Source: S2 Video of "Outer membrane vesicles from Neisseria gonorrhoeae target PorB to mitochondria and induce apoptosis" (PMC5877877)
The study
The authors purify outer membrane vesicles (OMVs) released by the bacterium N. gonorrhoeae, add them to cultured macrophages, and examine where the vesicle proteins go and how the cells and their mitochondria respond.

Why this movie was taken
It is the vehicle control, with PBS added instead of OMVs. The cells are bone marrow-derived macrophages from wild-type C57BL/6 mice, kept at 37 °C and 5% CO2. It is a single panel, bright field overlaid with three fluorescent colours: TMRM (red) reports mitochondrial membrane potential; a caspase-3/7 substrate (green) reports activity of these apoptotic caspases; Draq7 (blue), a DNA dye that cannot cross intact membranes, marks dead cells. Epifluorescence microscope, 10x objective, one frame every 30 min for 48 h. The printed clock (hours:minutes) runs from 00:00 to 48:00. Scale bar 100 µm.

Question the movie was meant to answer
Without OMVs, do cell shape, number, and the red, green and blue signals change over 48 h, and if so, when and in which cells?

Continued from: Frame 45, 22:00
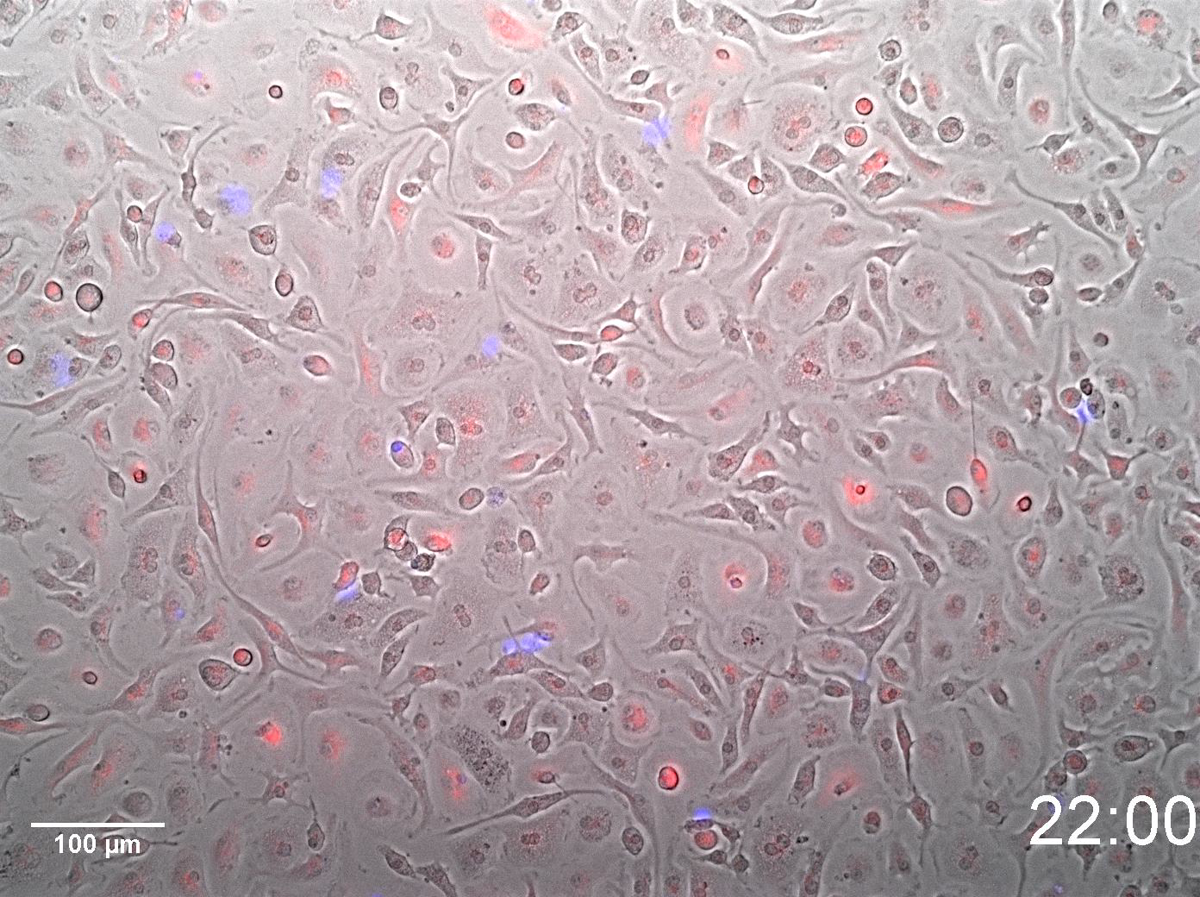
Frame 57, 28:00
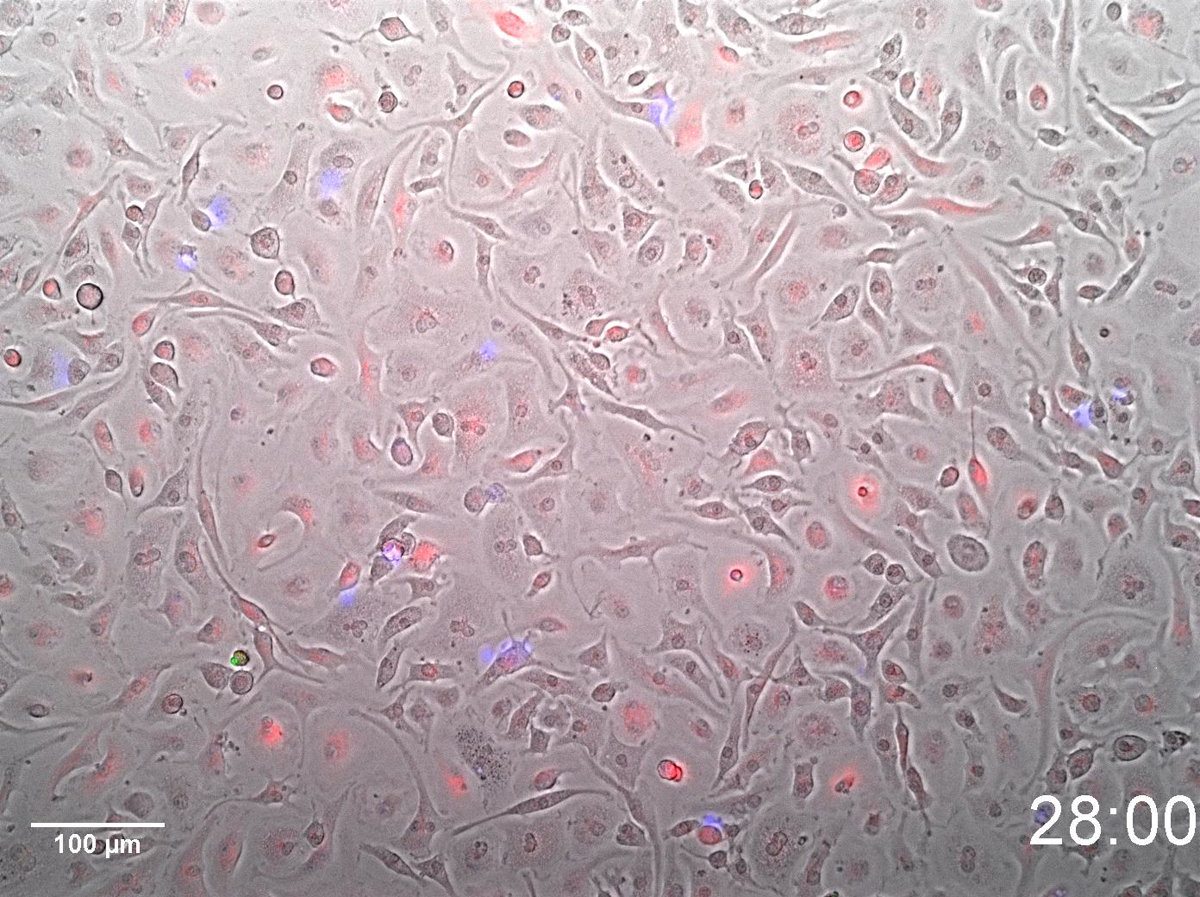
Apoptosis resumes in a few separate macrophages after the quiet spell, while the population as a whole stays alive. In the central cluster, the cell that lost its potential by 07:30 flared for caspase-3/7 from 22:30 to 23:30 and took up Draq7 from 24:00, more than sixteen hours after depolarizing. Its Draq7 body overlapped a round TMRM-positive neighbour at 26:00 and again at 28:00, suggesting uptake. Near the right edge, a compact cell already dark at 22:00 was strongly caspase-positive only at 26:00 and Draq7-positive at 26:30; its corpse has since shifted onto a spread neighbour.

Another macrophage condensed and peaked in TMRM at 25:30, then lost it stepwise through 28:00 while caspase activity rose from 27:00. Its potential began to fall first, but the two steps overlapped. It still excludes Draq7.

The corpse inside the oval macrophage has faded to a trace, consistent with phagosomal digestion. A lobed, TMRM-bright round body stands in the middle of a broad flat lamella, as it already did at 22:00, so it is more likely the domed centre of a spread macrophage, or a round cell lying on one, than apoptotic shrinkage.

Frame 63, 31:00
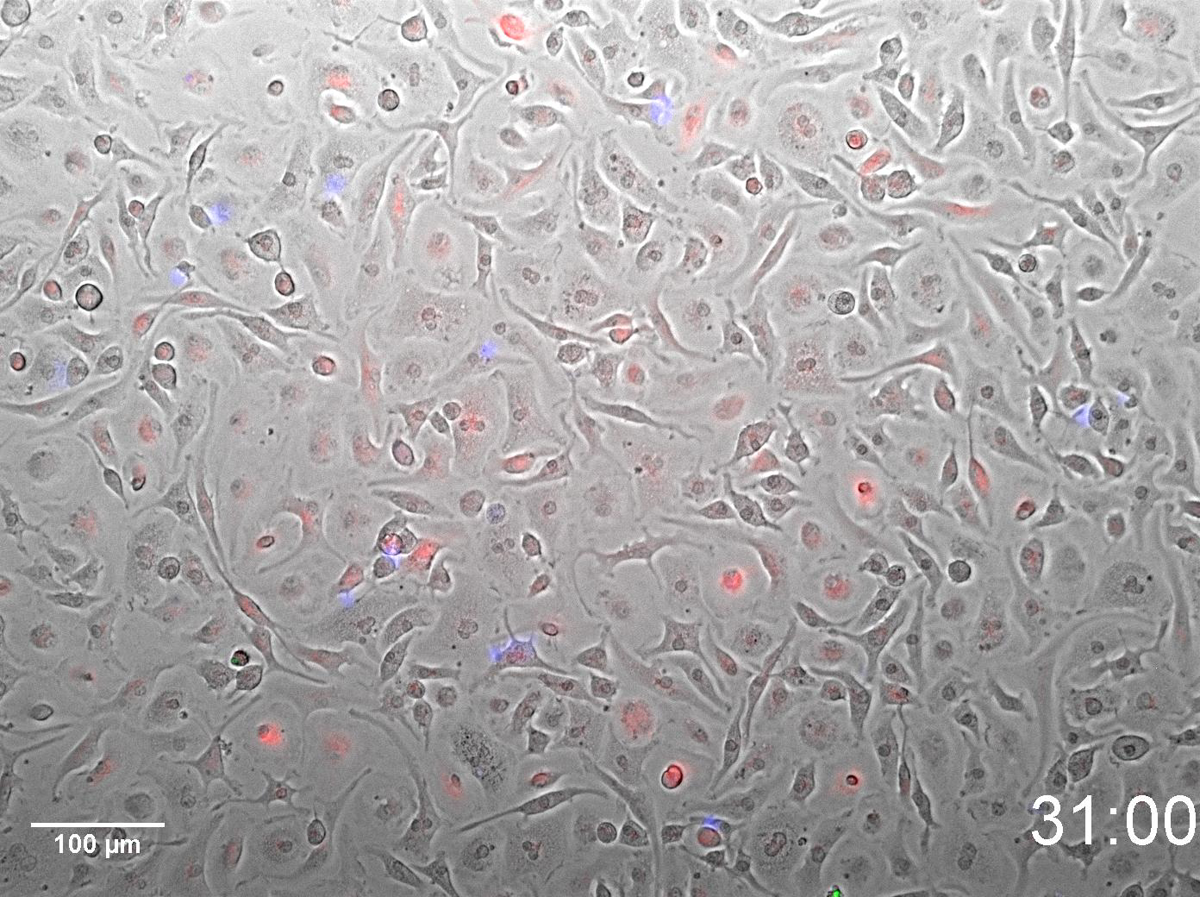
Division and death both continue at a low level, and the population as a whole stays alive. A spread, granular macrophage contracted to a smooth oval at 28:00 and had pinched into two lobes by 28:30, the clearest view yet of a cleavage furrow. From 29:00 one product is round and the other flattened beside it, and both are still there at 31:00, so the division apparently completed, with the daughters re-attaching at different speeds. Another macrophage rounded between 30:30 and 31:00 without caspase or Draq7 signal, probably entering mitosis.

The caspase-3/7-positive cell still excludes Draq7 after at least four hours, although its signal has fallen to about a third of its 28:00–29:00 level. Its dimming could reflect substrate leakage, but membrane failure is not shown. Caspase activity also appeared at the lower edge by 28:30 and was bright from 29:30.

The lobed TMRM-bright body at 28:00 appears round again, still polarized and still surrounded by its lamella, which argues against imminent apoptosis. TMRM signal fades partly because the field-wide background falls, so this is not evidence of general depolarization. Most Draq7-positive remnants persist, with no convincing new membrane failure.

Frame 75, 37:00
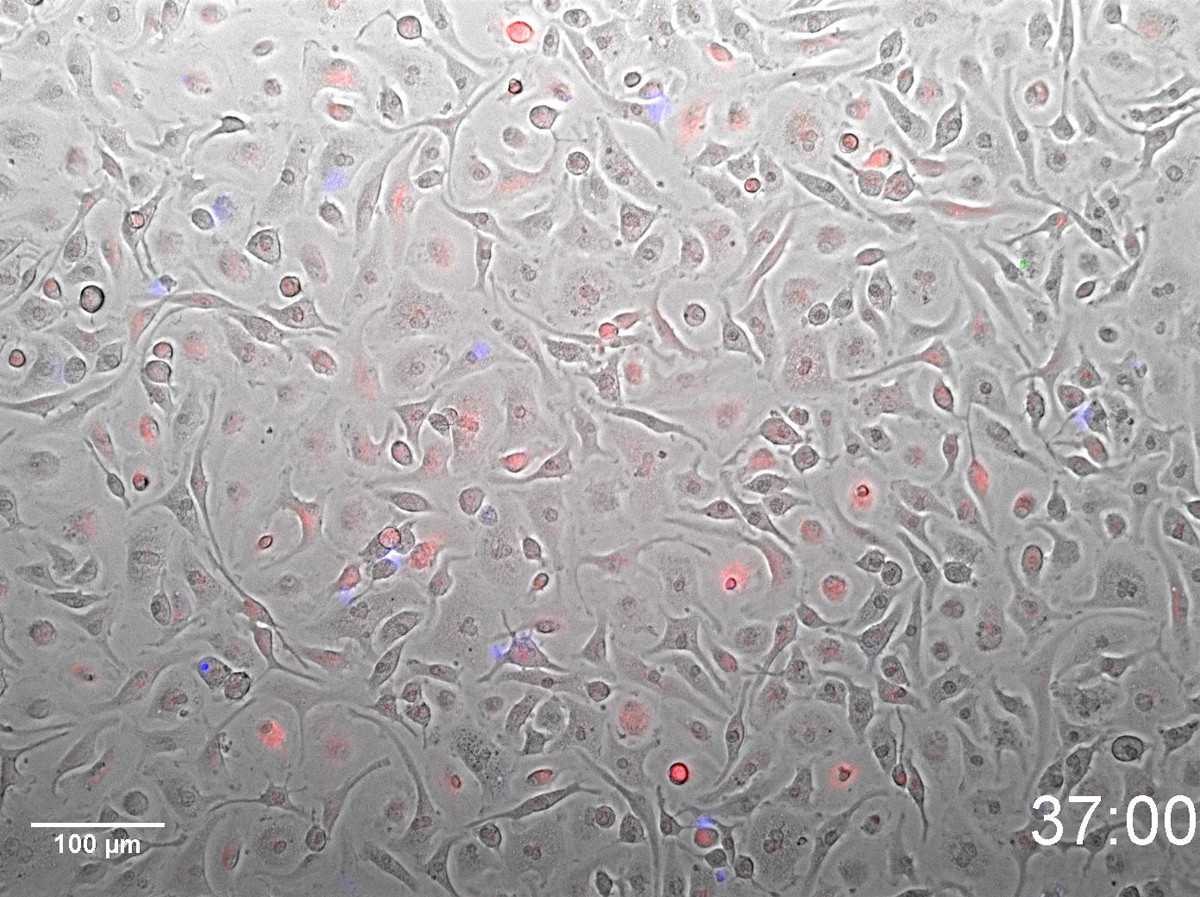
The macrophage culture stays in slow turnover, with a few apoptotic cells finishing or starting while most remain spread and polarized. The macrophage caspase-3/7-positive since 27:00 faded almost to background by 33:00, flared at 34:00 and was Draq7-positive at 34:30. Its membrane therefore held for about seven and a half hours, again with a flare just before failure. Its Draq7 body then shifted about 20 µm and has lain within the outline of an adjoining macrophage since about 35:30, so efferocytosis is likely. At the lower edge, the other caspase-positive cell kept its signal through 32:30 and was gaining Draq7 as it left the field at 33:00. A small Draq7 spot nearby at 31:30 had no caught source.

A dark, condensed body in the upper right at 36:00 showed faint caspase activity at 36:30 and a clear signal at 37:00.

The TMRM-rich round cores kept their potential throughout without caspase signal, each surrounded by a broad lamella. A compact appearance alone is thus a poor sign of imminent death. Another macrophage rounded in the last hour without death signals, possibly for mitosis.

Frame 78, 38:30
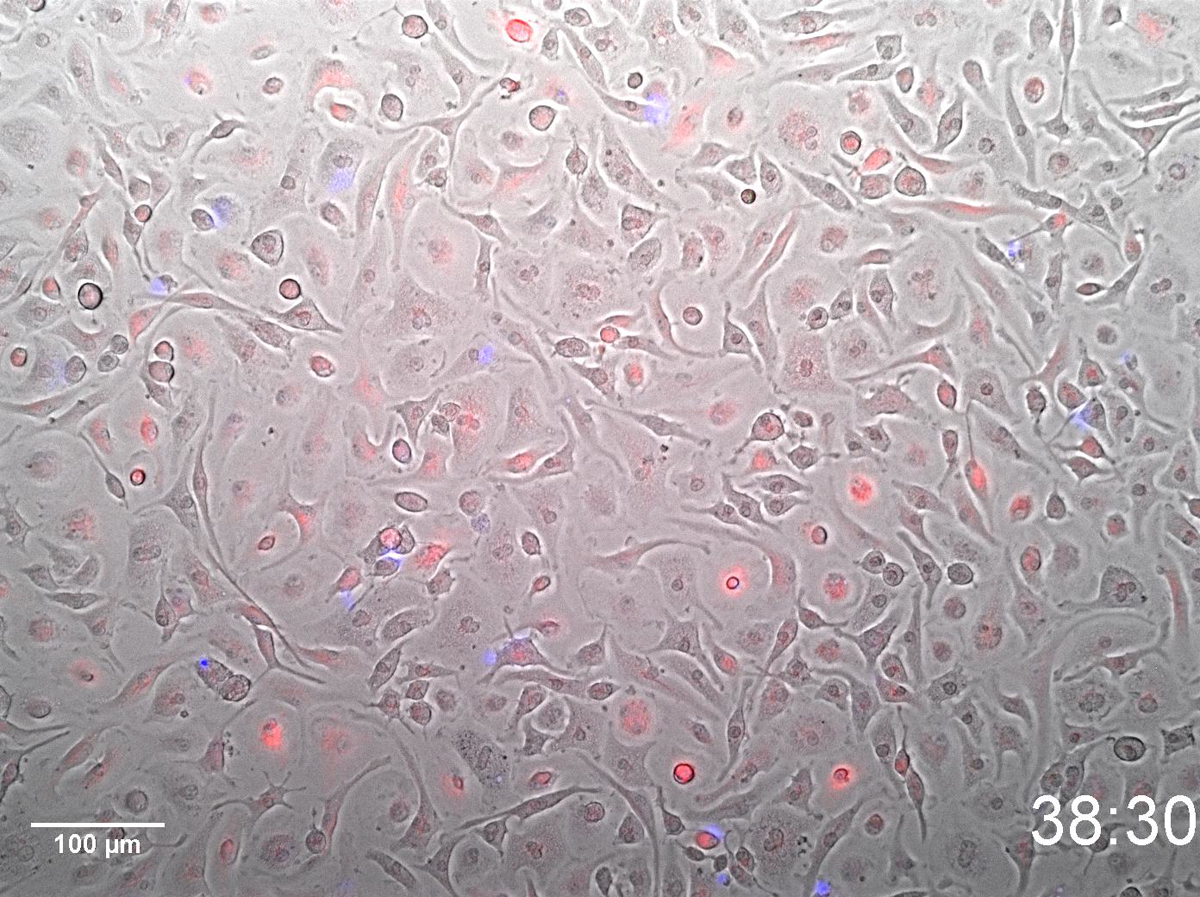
A small apoptotic body in the upper right passed from first faint caspase-3/7 activity at 36:30 to membrane failure by 37:30, a far shorter course than the seven to ten hours seen in others. It stayed Draq7-positive while coming to lie beside a neighbouring process. Capture is possible, but uptake is not shown. Draq7 also appeared at the lower edge by 38:00, perhaps the caspase-positive cell that left the field there at 33:00.

A compact macrophage above the centre lost most of its TMRM between 37:00 and 38:00 and is now dark, with at most a faint caspase signal, again suggesting potential falls first. The TMRM-rich round cores elsewhere shift between sharp and diffuse within unchanged lamellae, so their paling or spreading reflects shape or focus more than depolarization or recovery.

Most macrophages remain spread and polarized; the field-wide background rise is not hyperpolarization.

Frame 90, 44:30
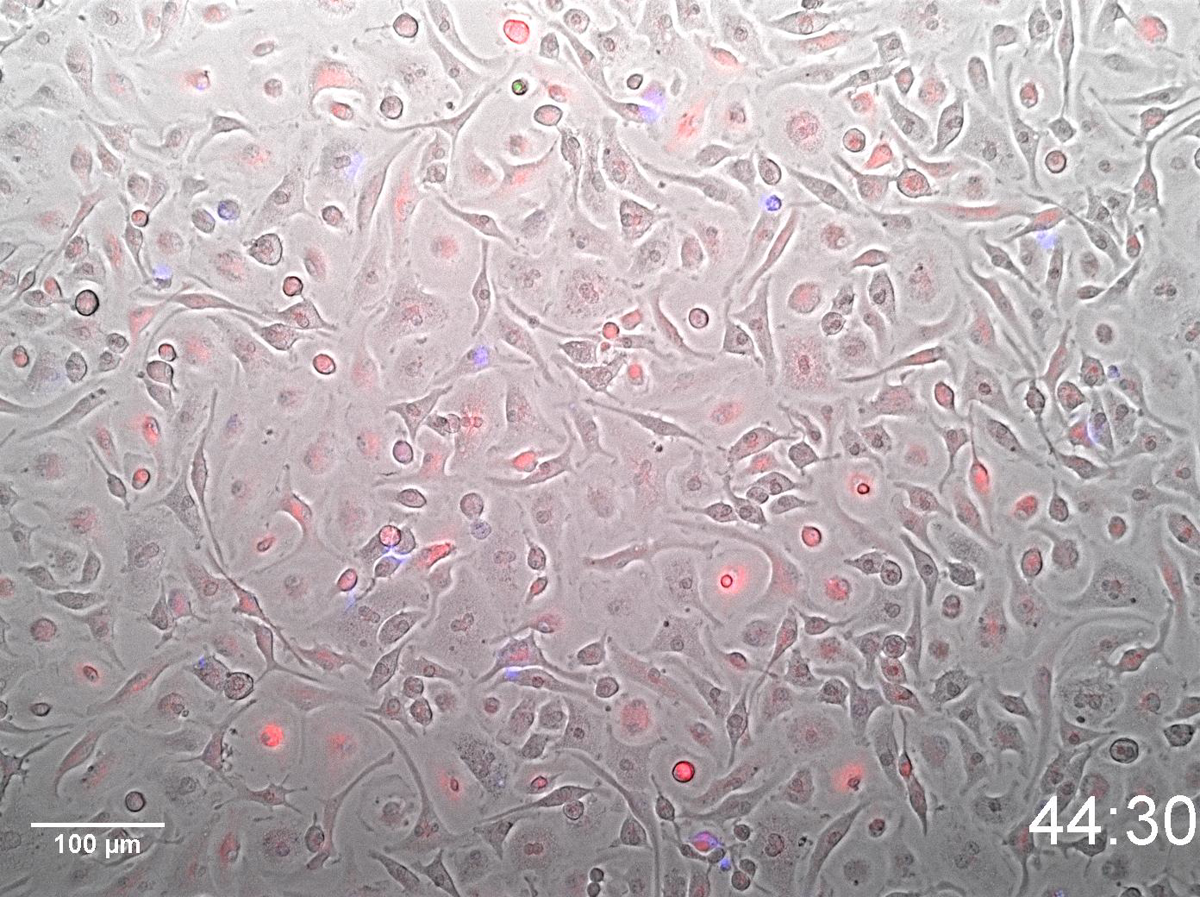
Two more macrophages move through apoptosis while the population stays alive. The cell that had lost TMRM by 38:00 was clearly caspase-3/7-positive from 39:00, dimmed, flared again at 41:00 and was Draq7-positive at 41:30, so its membrane failed about two and a half hours after activation, again just after a flare. In the upper part of the field, another cell stayed compact and TMRM-positive to 41:30, alternating between round and two-lobed, then lost its potential between 42:00 and 43:30; it has shown caspase activity since 44:00 and still excludes Draq7. Both again support falling potential before detectable caspase activity.

The upper-right apoptotic corpse shifted over 20 µm by 41:30 and then stayed beside a TMRM-rich spindle macrophage, strengthening the case for capture, though internalization is unresolved.

The long-lasting TMRM-rich cores keep alternating between a sharp and a diffuse appearance inside their lamellae without death signals. Another macrophage rounded by 41:30 and remains round without death signals, perhaps arrested or poorly attached. Most others stay spread and polarized.

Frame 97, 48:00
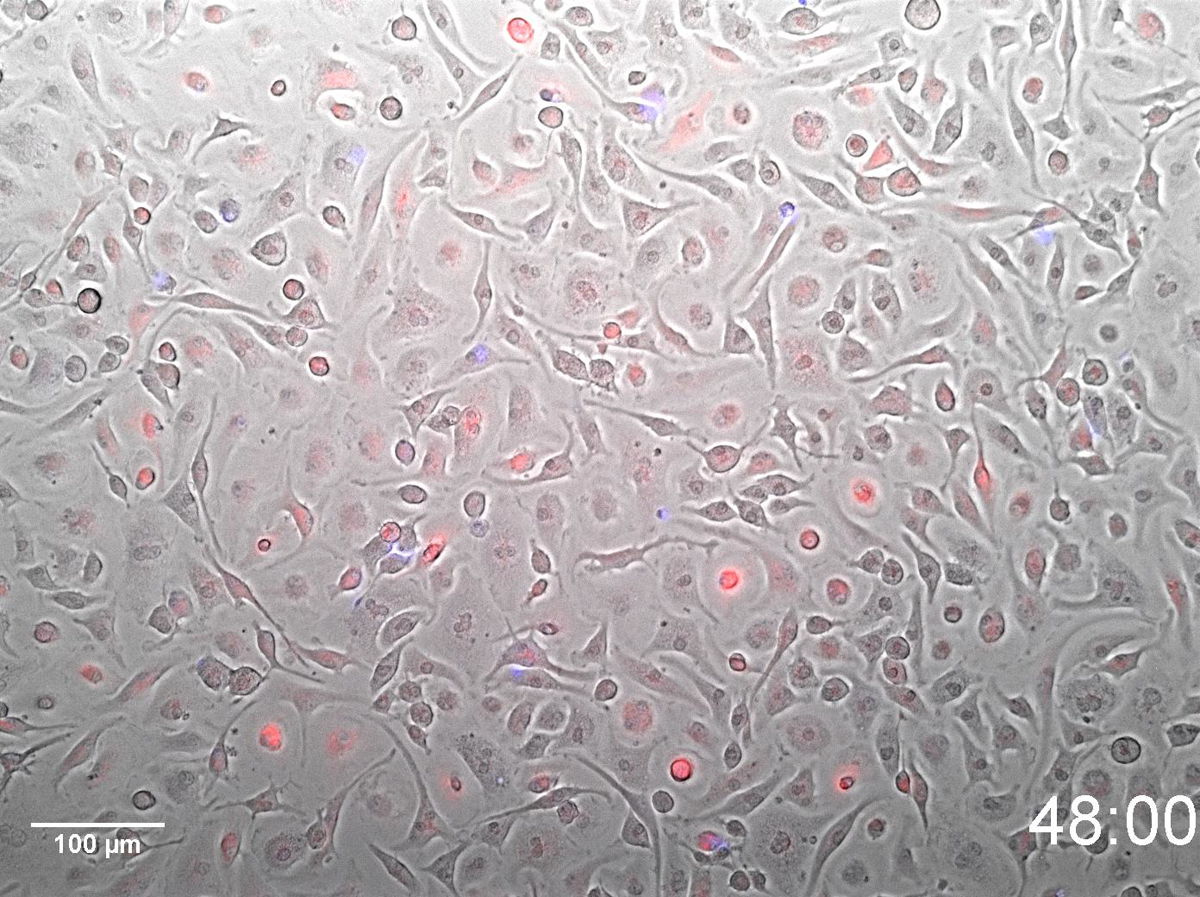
The macrophage culture ends in the same low-level turnover, with no late wave of death. The upper macrophage that was caspase-3/7-positive at 44:30 lost membrane integrity quickly, becoming Draq7-positive at 45:30. By 46:00 its remnant had shifted about 25 µm and overlapped the TMRM signal of a neighbouring cell; there it stays, its Draq7 fading by 47:30, so efferocytosis is likely though engulfment is not resolved. A second cell at the upper edge was caspase-positive at 45:30–46:30 and Draq7-positive by 47:30.

Division also continues: a spindle macrophage rounded at 45:00 and was replaced at 45:30 by two smaller cells end to end, both still attached and separating at 48:00.

A small Draq7 remnant that had rested beside cells near the lower edge travelled about 260 µm toward the centre from 44:30 with no visible host. Drift in the medium could explain this as well as transport, so movement alone is weak evidence of carriage.

TMRM-rich cores keep their potential. At 48 h most cells remain spread, attached and polarized; apoptosis under PBS was sporadic and asynchronous.

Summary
Bone marrow-derived macrophages adhere, spread and crawl, holding TMRM in polarized mitochondria. Under PBS, the culture stays alive for 48 h through slow turnover. Rounded cells without death signals were replaced by touching pairs within half an hour to an hour throughout (00:30, 05:00, 10:30, 14:00, 45:30), with a cleavage furrow at 28:30 and both daughters persisting, so the cells proliferate; one pair merged back into a single outline by 21:30.

Scattered macrophages die throughout. In the best-followed deaths, a compact, TMRM-bright cell loses its potential (04:00–05:00, 37:00–38:00), then shows caspase-3/7 activity, and finally takes up Draq7. This order fits intrinsic apoptosis, although the caspase substrate may report late and the steps can overlap. The caspase phase lasted from half an hour or an hour to about ten hours, and one cell took over sixteen hours from depolarization to Draq7. Several cells flared for caspase just before membrane failure. At least four cells took up Draq7 with no caspase phase caught (01:30, 02:00, 14:30, 19:00).

Neighbours probably clear many corpses: Draq7 bodies reached TMRM-positive macrophages by 10:00, 19:00 and 19:30 and faded there over hours. At 48:00 most cells remain spread, attached and polarized.

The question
Without OMVs, the population shows no sustained change in shape or wave of death. Individual cells round, divide and respread. Cell density appears maintained, but cells were not counted. Most cells keep TMRM, but the area of strong TMRM signal falls by about a third over 48 h (3.4% to 2.4% of the field), with a reversible dip near 36:00 that follows the background; bleaching, dye loss or illumination could explain this as well as lower potential. Caspase-3/7 marks no more than about three clear cells at a time and about sixteen in all. Draq7 sites rise from about nine to 15–18 by 20:00 and then level off, as clearance roughly matches new death. Measured the same way, the companion OMV movie rises from about 14 Draq7 sites to about 75 and its TMRM signal falls steeply by 10–12 h before returning. The movie answers clearly that no mass apoptosis or depolarization occurs, but only partly for cell number and average potential.

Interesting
1. Caspase signal often fades and then flares within about an hour and a half before Draq7 enters, at 15:30, 16:00–16:30, 23:30, 34:00 and 41:00 in different cells. A late burst of caspase activity, or easier substrate entry through a failing membrane, could explain it. The flare is fairly certain despite 30-min sampling; the cause is speculative. Gasdermin E contributes to secondary necrosis in drug-treated mouse macrophages (PMC6797504), but this step can also occur without it (PMC12697764). Image every few minutes with an intracellular caspase FRET reporter, comparing gasdermin E-deficient cells.

2. Some TMRM-rich, compact round bodies persist for many hours without death signals, each surrounded by a broad lamella. They may be domed centres of spread macrophages or round cells lying on or inside them. Persistence is certain; their identity is not. Combine z-stacks with membrane, nuclear and potential-independent mitochondrial dyes.

3. Living macrophages probably take up and digest corpses within hours of membrane failure, so Draq7 sites undercount deaths. Confidence is moderate to good where bodies stay with one host and fade, lower elsewhere: one remnant drifted about 260 µm. Test with confocal imaging of membrane and phagosome markers, and by blocking phosphatidylserine recognition.

